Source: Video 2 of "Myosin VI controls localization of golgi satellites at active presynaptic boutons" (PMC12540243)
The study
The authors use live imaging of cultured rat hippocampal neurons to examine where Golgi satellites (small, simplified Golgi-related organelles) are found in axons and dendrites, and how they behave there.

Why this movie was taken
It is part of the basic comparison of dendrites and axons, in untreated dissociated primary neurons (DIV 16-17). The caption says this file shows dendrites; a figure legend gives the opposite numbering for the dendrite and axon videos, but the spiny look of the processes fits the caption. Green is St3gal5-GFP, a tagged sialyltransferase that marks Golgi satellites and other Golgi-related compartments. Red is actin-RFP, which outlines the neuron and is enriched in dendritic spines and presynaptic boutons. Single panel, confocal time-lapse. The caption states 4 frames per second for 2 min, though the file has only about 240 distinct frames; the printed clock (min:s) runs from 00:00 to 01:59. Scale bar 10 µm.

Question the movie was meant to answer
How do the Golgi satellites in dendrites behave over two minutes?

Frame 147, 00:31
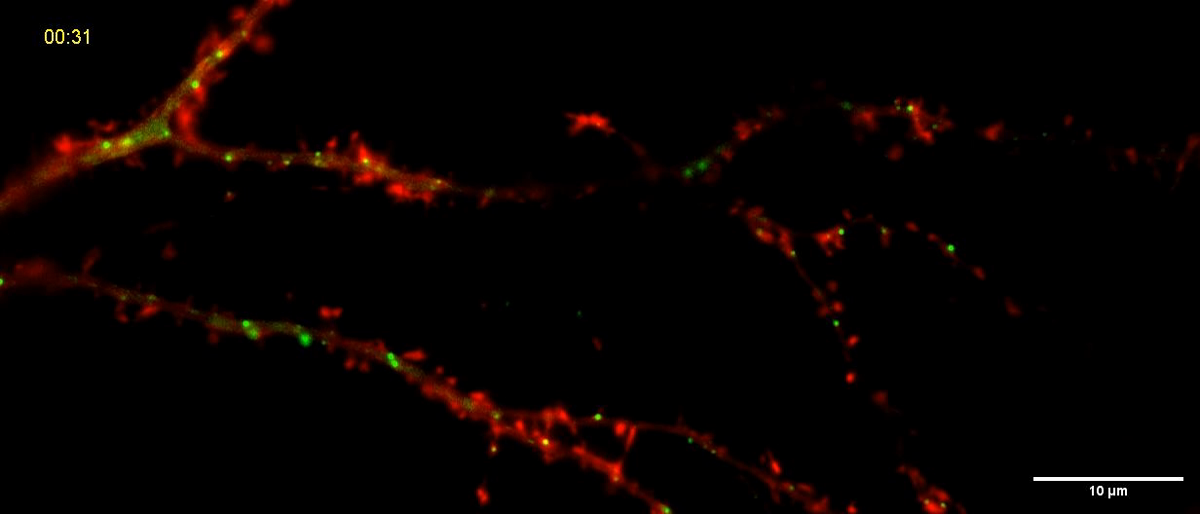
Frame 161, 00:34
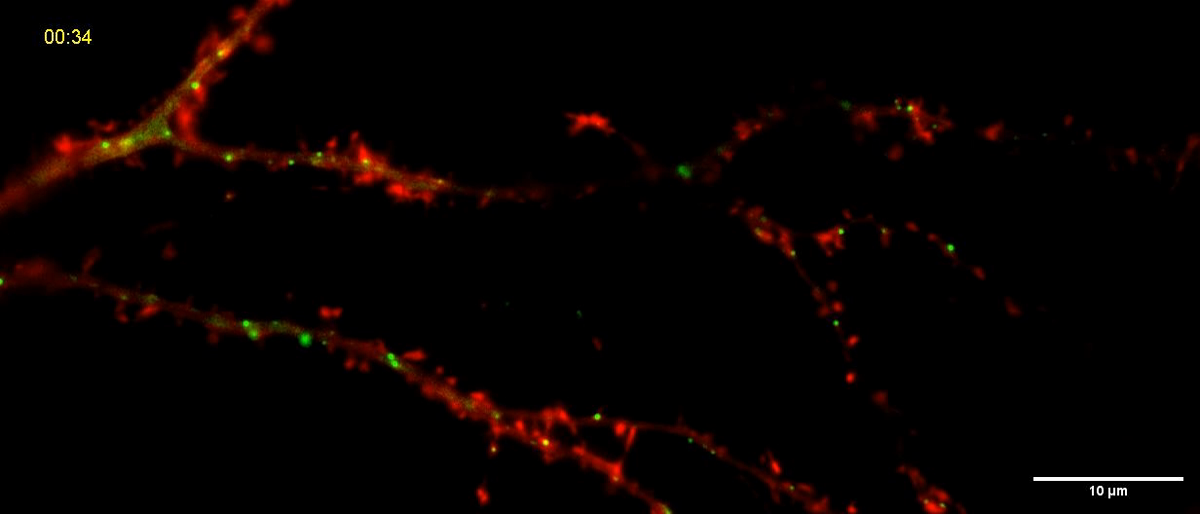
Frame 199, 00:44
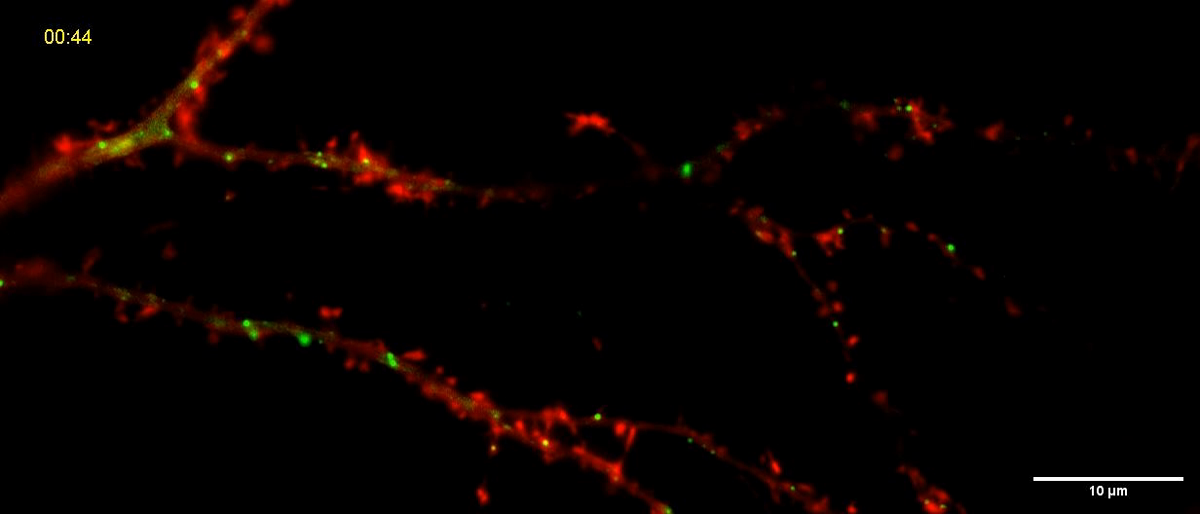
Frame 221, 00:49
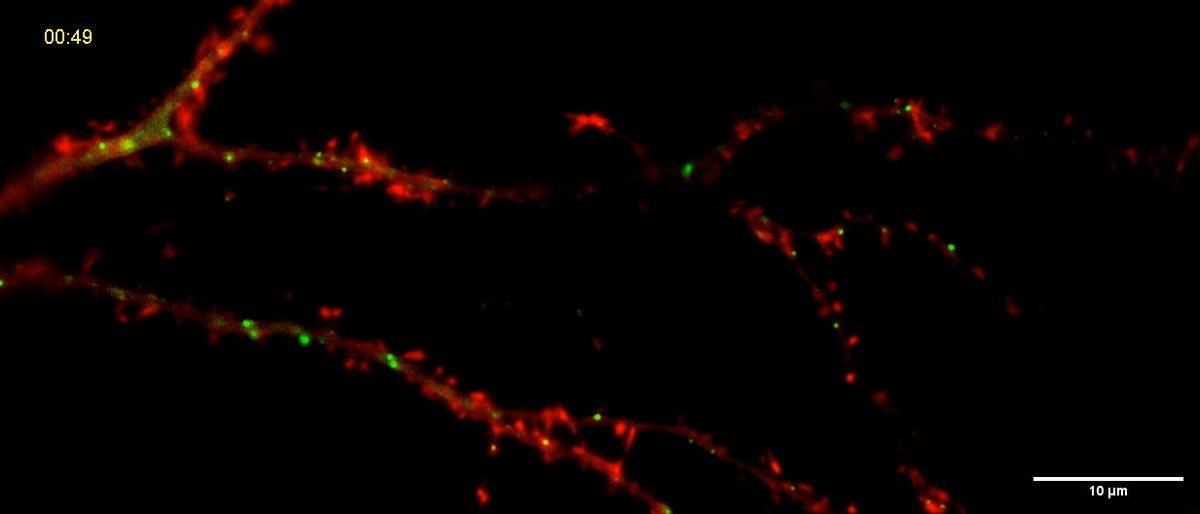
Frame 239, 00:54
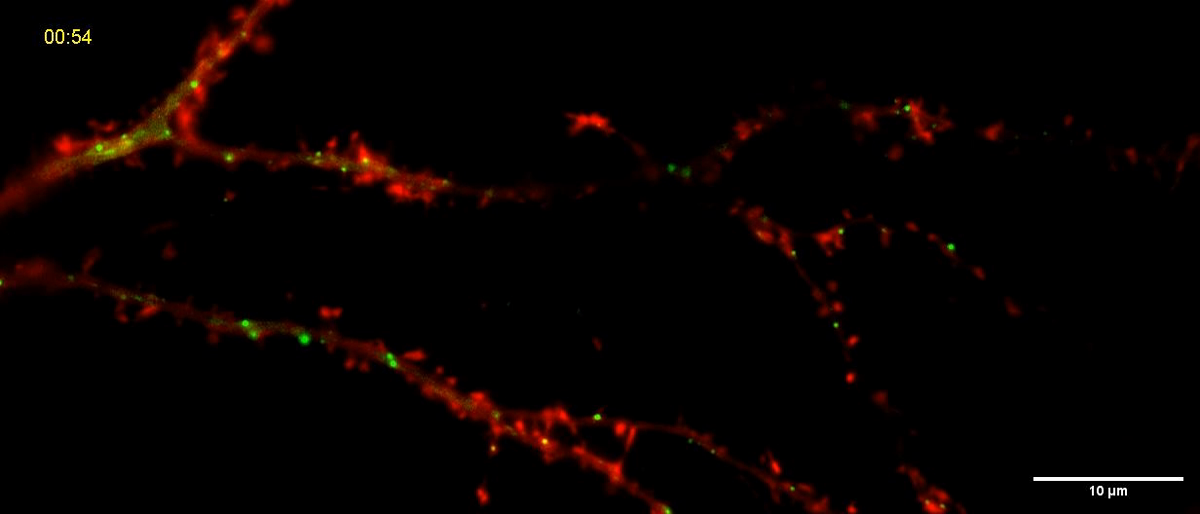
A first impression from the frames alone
Two compartments meet, stay docked for about 20 s, and part with one having passed the other. One compartment closes on a nearly stationary neighbour by 00:33-00:34, remains in contact until about 00:51 as a two-lobed body whose axis turns, then leaves on the opposite side and ends almost 3 µm away. Two visible lobes argue against complete fusion. A contact this long is much more than a pass-by and would allow brief exchange of enzyme or lipid. It could be a kiss-and-run type encounter between satellites, docking through tethering proteins, or a traffic jam in a thin process.

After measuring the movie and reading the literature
Golgi satellite pauses beside another, then moves on
Once in one movie, a small Golgi compartment in a thin nerve-cell branch ran up to a parked one, stayed beside it for about 18 seconds while shuffling back and forth, and left on the far side; this looks like an ordinary pause, and neither docking nor exchange was shown.

The event is real, and it is one event. In a thin neurite a bright St3gal5-GFP spot creeps and then runs, at up to 0.6 µm/s, to a dimmer resident, stays within half a micrometre for 18-20 s, and leaves on the other side to settle 2.6 µm away. The resident stays. Two Gaussians fit the joined body 2-6 times better than one, so complete, lasting fusion is unlikely. Drift and saturation do not explain it.

The tests that would settle the meaning cannot be run: z-stacks, photoconversion, microtubule label, a perturbed dendrite, a second event. All other movies are axons, and 0 of 4 gave a measured repeat.

What speaks against 'much more than a pass-by' is the spot's own record. It made three stops in two minutes; the one beside the neighbour was the shortest at 6 of 8 speed settings, though stops break into pieces at the strictest. The paper's mean dendritic pause is 19.1 s. The turning axis comes from the mobile spot shuffling along a lane about 0.3 µm to one side, crossing the resident, returning and crossing again; a line fits better than a circle, with the caution that the spots are closer than their width.

What speaks against my reading: it stopped exactly beside the resident. In an axon of Video 5 a traced satellite crossed four of four clear stationary lines in 2-7 s each, so passing need not take 18 s, and obstruction by the resident remains open. The link to actin-rich spots, attractive because dendritic organelles stall there (PMC6669925), is weak here: p = 0.04 for three stops, 0.06 for two cleaner ones.

Exchange cannot be judged. Both spots roughly halve in brightness around parting, more than the 10-15% fall in broad reference areas. But a nearby uninvolved patch fell threefold over the movie, the mobile spot varied 8k-15k while parked, and the resident brightened before contact, not during it. Local focus change is a likely but inferred cause.

The source paper counts pauses, crops this neurite out of Fig. 3a, and only speculates on satellite fusion. The general behaviour, parked organelles hindering cargo that reverses or changes track, is in an opened review (PMC6823667). What is left as new is one example between two dendritic Golgi satellites.

Verdict: passing and prolonged proximity are seen; contact, docking and exchange are untested. Ordinary pause about 60%, passive obstruction about 20%, specific reversible docking about 12%, of which the novel reading, tethering with possible exchange, about 10%.

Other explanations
1. Crowding: resident, alone or with actin, as passive obstacle. For: stop begins on meeting it; back-and-forth movement; the longer stay than in the axon passes. Against: the spot was already on the far side by frame 161, then returned; equal or longer stops without contact. About 20%. Not separable from the best explanation with one event.
2. Specific docking or kiss-and-run exchange. For: separation stays 0.33-0.43 µm; both spots are dimmer afterwards; 18 s matches one published endosome example. Against: neither spot gained at parting (mobile 8.9k to 5.8k to 4.6k, resident 7.0k to 4.8k to 3.6k); path fits a lane better than a pivot; resident's gain (4.1k to 6.8k) came at about frames 104-134, before contact, while the mobile spot fell 12.2k to 10.6k. Such a near-balanced change at 1.5 µm distance could even be read as transfer, but brightness varies without contact too: mobile 8k to 15k while parked, and an uninvolved patch fell 2697 to 840, though much of that fall came before contact. Broad reference areas fell only about 10-15% from frame 150 to 270, so bleaching alone does not explain the halving; local focus change is inferred. About 12%.
3. Different depths or overlapping processes only. Single plane. About 5%.
4. Identity swap (resident left, newcomer stayed). Lanes stay apart (y about 167-168 and 172) but below resolution; not excluded. About 3%.

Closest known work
Nearest opened: PMC6823667 (review, passages): stationary organelles and actin-rich regions impede moving cargo, which can reverse or switch tracks. Same: general behaviour. Differs: axon-centred; no Golgi satellites in passages read. What is left as new: only that one such encounter occurs between two St3gal5-positive satellites in a dendrite.
PMC6669925 (opened, passages): dendritic lysosomes and kinesin-driven peroxisomes stall at F-actin patches. Differs: other organelles, not pairs.
PMC12540243 (source, opened): same satellites and pause length; no encounter found.
PMC9359993 (opened, passages): endosome kiss-and-run, one example 18 s, with cargo transfer. Differs: worm and HeLa endosomes, two colours, knock-outs.
PMC8494481 (opened, keyword passages): cargo moving into non-motile dendritic Golgi puncta; no encounters found.
PMC8209480 (opened, keywords): no fusion or contact found; its pause data were not reached.
PMC4695265 (Che 2016, cargos slow when crossing stationary organelles): could not be opened, known by title only.

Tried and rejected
Brightness exchange: not usable, since other structures dim, brightness varies without contact, and display clipping (61% zero pixels in the crop) makes sums non-linear. Pivot: fits worse than a lane. Resident dragged along: about 0.1 µm, within reference wander. Actin test: first version p = 0.006 used peaks that may contain bleed-through; cleaner versions p = 0.04 and 0.06, so no longer used as main evidence. A check's bleed-through check used the wrong box; repeated at the right site in a check. Video 5 trace after row 204 discarded. First crop missed the event.

